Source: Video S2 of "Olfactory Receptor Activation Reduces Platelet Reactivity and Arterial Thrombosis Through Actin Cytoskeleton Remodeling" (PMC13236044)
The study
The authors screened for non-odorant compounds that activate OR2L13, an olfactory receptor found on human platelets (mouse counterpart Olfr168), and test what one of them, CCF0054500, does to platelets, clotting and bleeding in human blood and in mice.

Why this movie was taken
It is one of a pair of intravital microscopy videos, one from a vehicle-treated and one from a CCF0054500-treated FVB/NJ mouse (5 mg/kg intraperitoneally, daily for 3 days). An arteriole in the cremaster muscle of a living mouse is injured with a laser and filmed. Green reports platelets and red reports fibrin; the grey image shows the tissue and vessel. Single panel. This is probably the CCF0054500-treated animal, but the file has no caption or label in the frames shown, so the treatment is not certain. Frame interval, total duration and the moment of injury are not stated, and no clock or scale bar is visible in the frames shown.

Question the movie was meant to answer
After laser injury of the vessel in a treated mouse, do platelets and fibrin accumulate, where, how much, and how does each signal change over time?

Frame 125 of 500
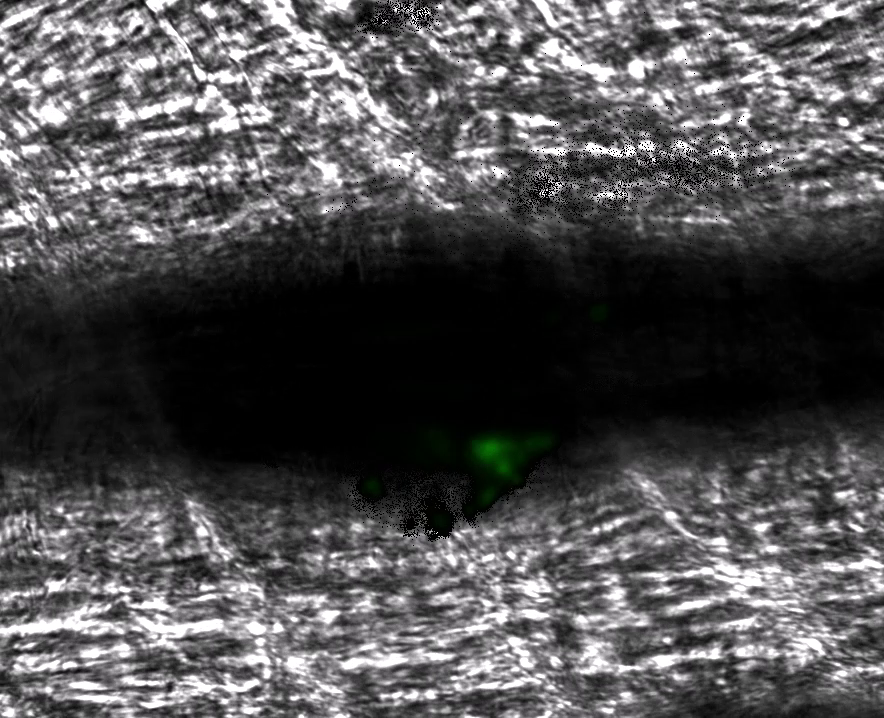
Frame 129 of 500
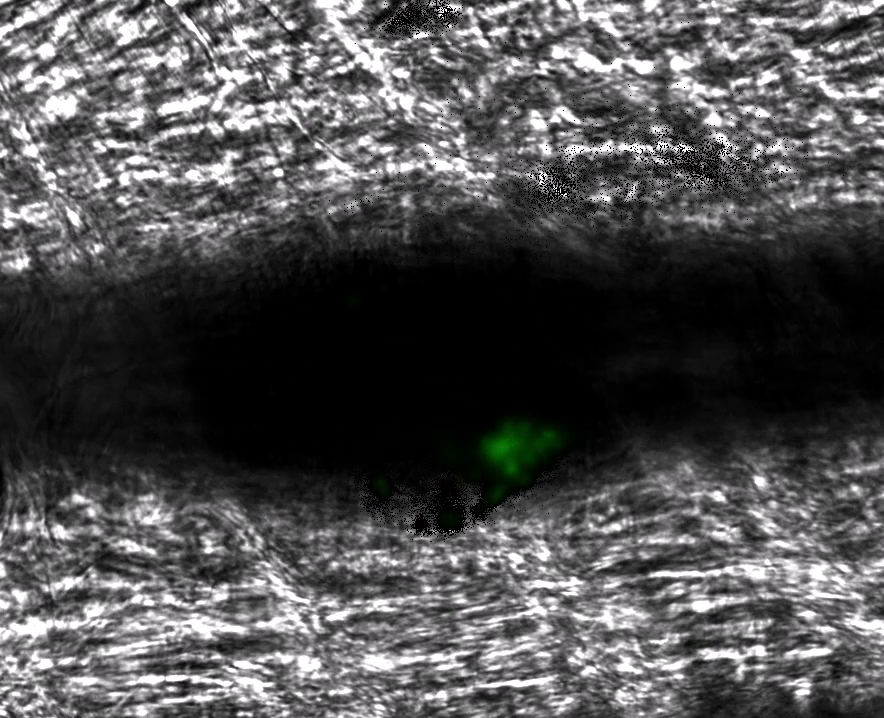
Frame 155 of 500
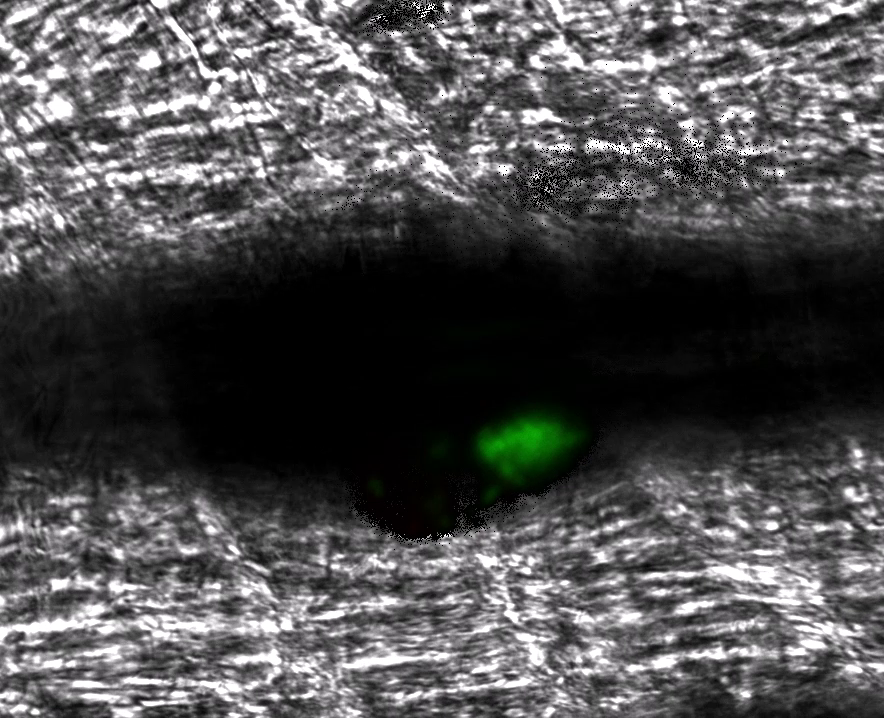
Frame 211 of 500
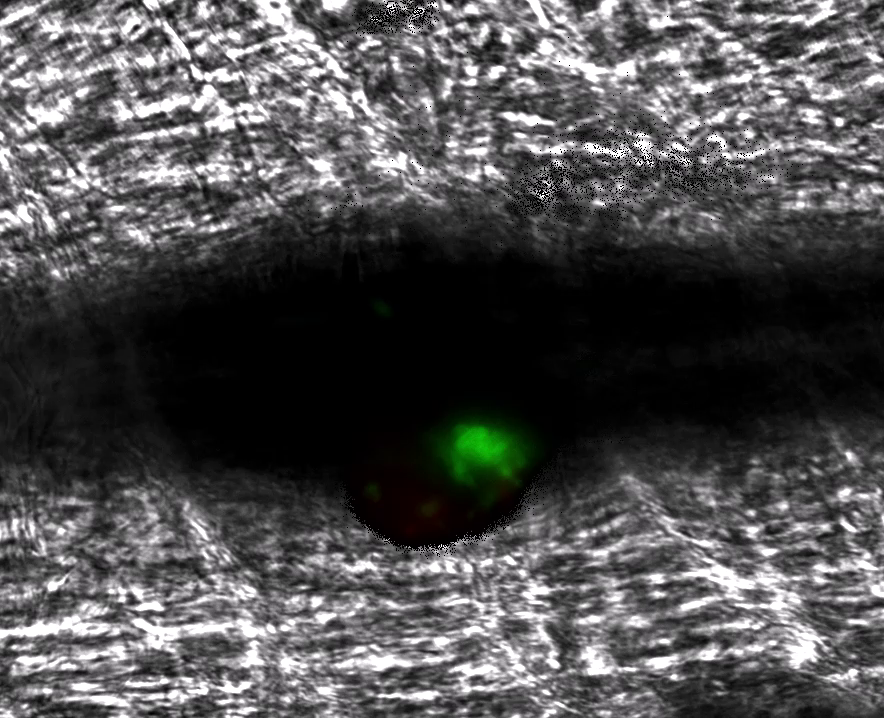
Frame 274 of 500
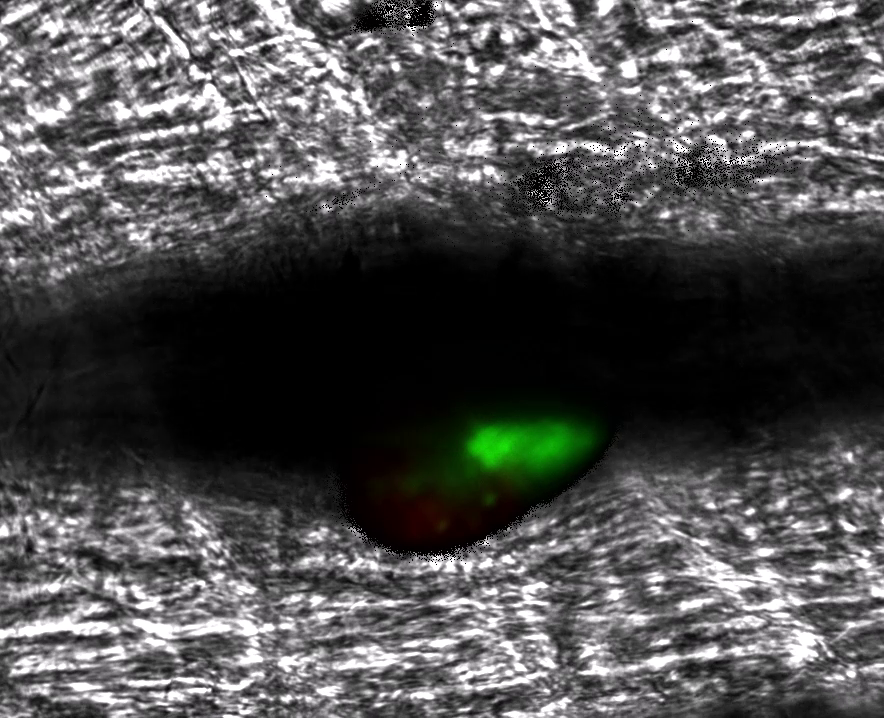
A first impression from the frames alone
Platelets hold the two edges of the injury, while fibrin fills the platelet-poor floor between them. Seen: the main platelet mass is anchored at the downstream edge of the wall notch, and a small platelet spot sits at the upstream edge by frame 86, before fibrin is visible, and remains near there for most of the movie. Fibrin later appears between these sites and stays strongest deep in the pocket, so its maximum lies upstream of and deeper than the platelet core instead of inside it. Inference: the lesion may be a pit or small hole whose rim binds platelets, while damaged endothelium or exposed tissue-factor-bearing matrix on the floor supports thrombin. This is a more specific geometry than simply fibrin beneath platelets. The single focal plane could hide a ring or an overlap in depth.

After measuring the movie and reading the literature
Fibrin settles in injured wall, beside platelets
In two filmed mouse artery injuries, one probably drug-treated and one control, fibrin builds up deeper and further upstream than the main platelet mass, but the proposed pattern of platelets on two edges with a bare floor between them does not hold.

Tests the claim needs but that cannot be run here: a z-stack, wall and procoagulant labels, a channel-alignment image, and more thrombi. The test that could be run, whether the floor is platelet-poor, came out mainly against it.

After a laser injures an arteriole, platelets stick and fibrin forms. The first reader proposed that platelets hold two edges of a pit and fibrin fills a bare floor. What survives is narrower: the platelet mass sits downstream and lumenal of the fibrin, in 301 of 301 frames of this thrombus and, by centroid, 301 of 301 of the vehicle thrombus. That is 2 of 2 thrombi, not hundreds of events. The vehicle is less clean: 18 of 401 frames from frame 100 are reversed along the vessel, and peaks agree in 252 of 301, partly because its green is saturated.

The bare floor fails. Platelet peaks lie there in 41 of 86 frames before fibrin and 100 of 101 while it forms; they are gone only at the end (1 of 61). The upstream spot, real and present before fibrin in 75 of 86 frames, also vanishes (2 of 61), leaving one platelet side, the downstream one. One fibrin focus coincides with a floor punctum whose green drops from 17.5 to 0.1 as red rises. In the first reader's favour, the earliest fibrin focus never shows green, and the early floor is less often occupied than either edge. The pocket outline cannot be read as anatomy, because fluorescence overwrites the grey tissue image.

In the vehicle, fibrin starts on the visibly scarred wall without overlapping green; later green covers more than half of the red area in 301 of 301 frames. So the separation does not require the drug. I infer, without test, that fibrin stays exposed here because few platelets gather, which fits the paper's report of fewer platelets and unchanged fibrin.

Channel misregistration is not fully excluded: both offsets point the same way and a shifted red pattern correlates up to 0.80 with green. It is disfavoured because the best shift changes within each movie and one punctum matches the red maximum within 2 px; my local alignment test was inconclusive.

The paper measures totals, and Figure 4A shows the arrangement only faintly; supplements s006 and s007 contain no match. Fibrin and phosphatidylserine on the wall, apart from platelets, are already reported in this model (PMC10231993). What is left is a descriptive detail in one thrombus, so I score it low.

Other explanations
1. A pit or hole whose rim binds platelets and whose floor makes fibrin (first reader). Needs a z-stack and a wall label: cannot be run. For: upstream spot and downstream chain flank the fibrin; the first focus lacks green; pre-fibrin floor occupancy is lower (41/86 against 75/86 and 86/86). Against: floor peaks in 100 of 101 frames while fibrin forms; upstream edge empty in 59 of 61 late frames; outline is a matte; 0 of 1 vehicle movies. About 8%.
2. Fixed red/green misregistration. Needs a bead image: none. For: both offsets point the same way, and a shifted red pattern correlates up to 0.80 with green. Against: best shift drifts from (64,-56) to (48,-40) px here, and is (88,-48), (84,-52), (32,-32), (76,-36) px in the vehicle; vehicle fibrin sits on the brightfield scar; the floor punctum and red maximum coincide within 2 px. The local registration test gave a late correlation of only 0.08 and is inconclusive. About 8% as main cause.
3. Floor platelets present but unseen (out of focus, below display floor, antibody label lost or bleached). For: floor and upstream puncta fade. Against uniform bleaching: the downstream punctum falls only from 35.1 to 19.2. About 40% as a contributor; compatible with the best explanation.

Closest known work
NEAREST: PMC10231993 (opened): laser-injured cremaster arterioles at 2 frames/s; phosphatidylserine along the vessel wall, not in the growing platelet aggregate, extending proximal and distal; fibrin on the wall even when eptifibatide blocked platelets. It cites earlier work that fibrin generation along the wall can be independent of platelets. Same: wall fibrin apart from platelets. Differs: other treatments; no two-edge geometry in the passages read.
PMC10231982 (opened), its commentary: same conclusion.
PMC8445961 (opened): jugular puncture; platelets nucleate locally as pedestals with gaps, fibrin at the base. Differs: vein, open hole, electron microscopy.
PMC6899896 (opened): vessel-wall control of fibrin after laser injury; no such geometry in the passages read.
PMC4162104 and PMC1766383: not in the open collection, untested.
LEFT AS NEW: only the descriptive course of floor puncta fading under growing fibrin, in one thrombus.

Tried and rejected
Tissue registration failed in the main movie (60 px jumps; match score about 0.38), so a wall-attached punctum was followed. Early red under green rejected as bleed-through (red 3.3 where green is 79.5). Black pocket as anatomy rejected. One fixed channel shift disfavoured, not excluded. Vehicle green saturates, so late peaks are unreliable and centroids are compressed. Local red-green registration test: inconclusive.

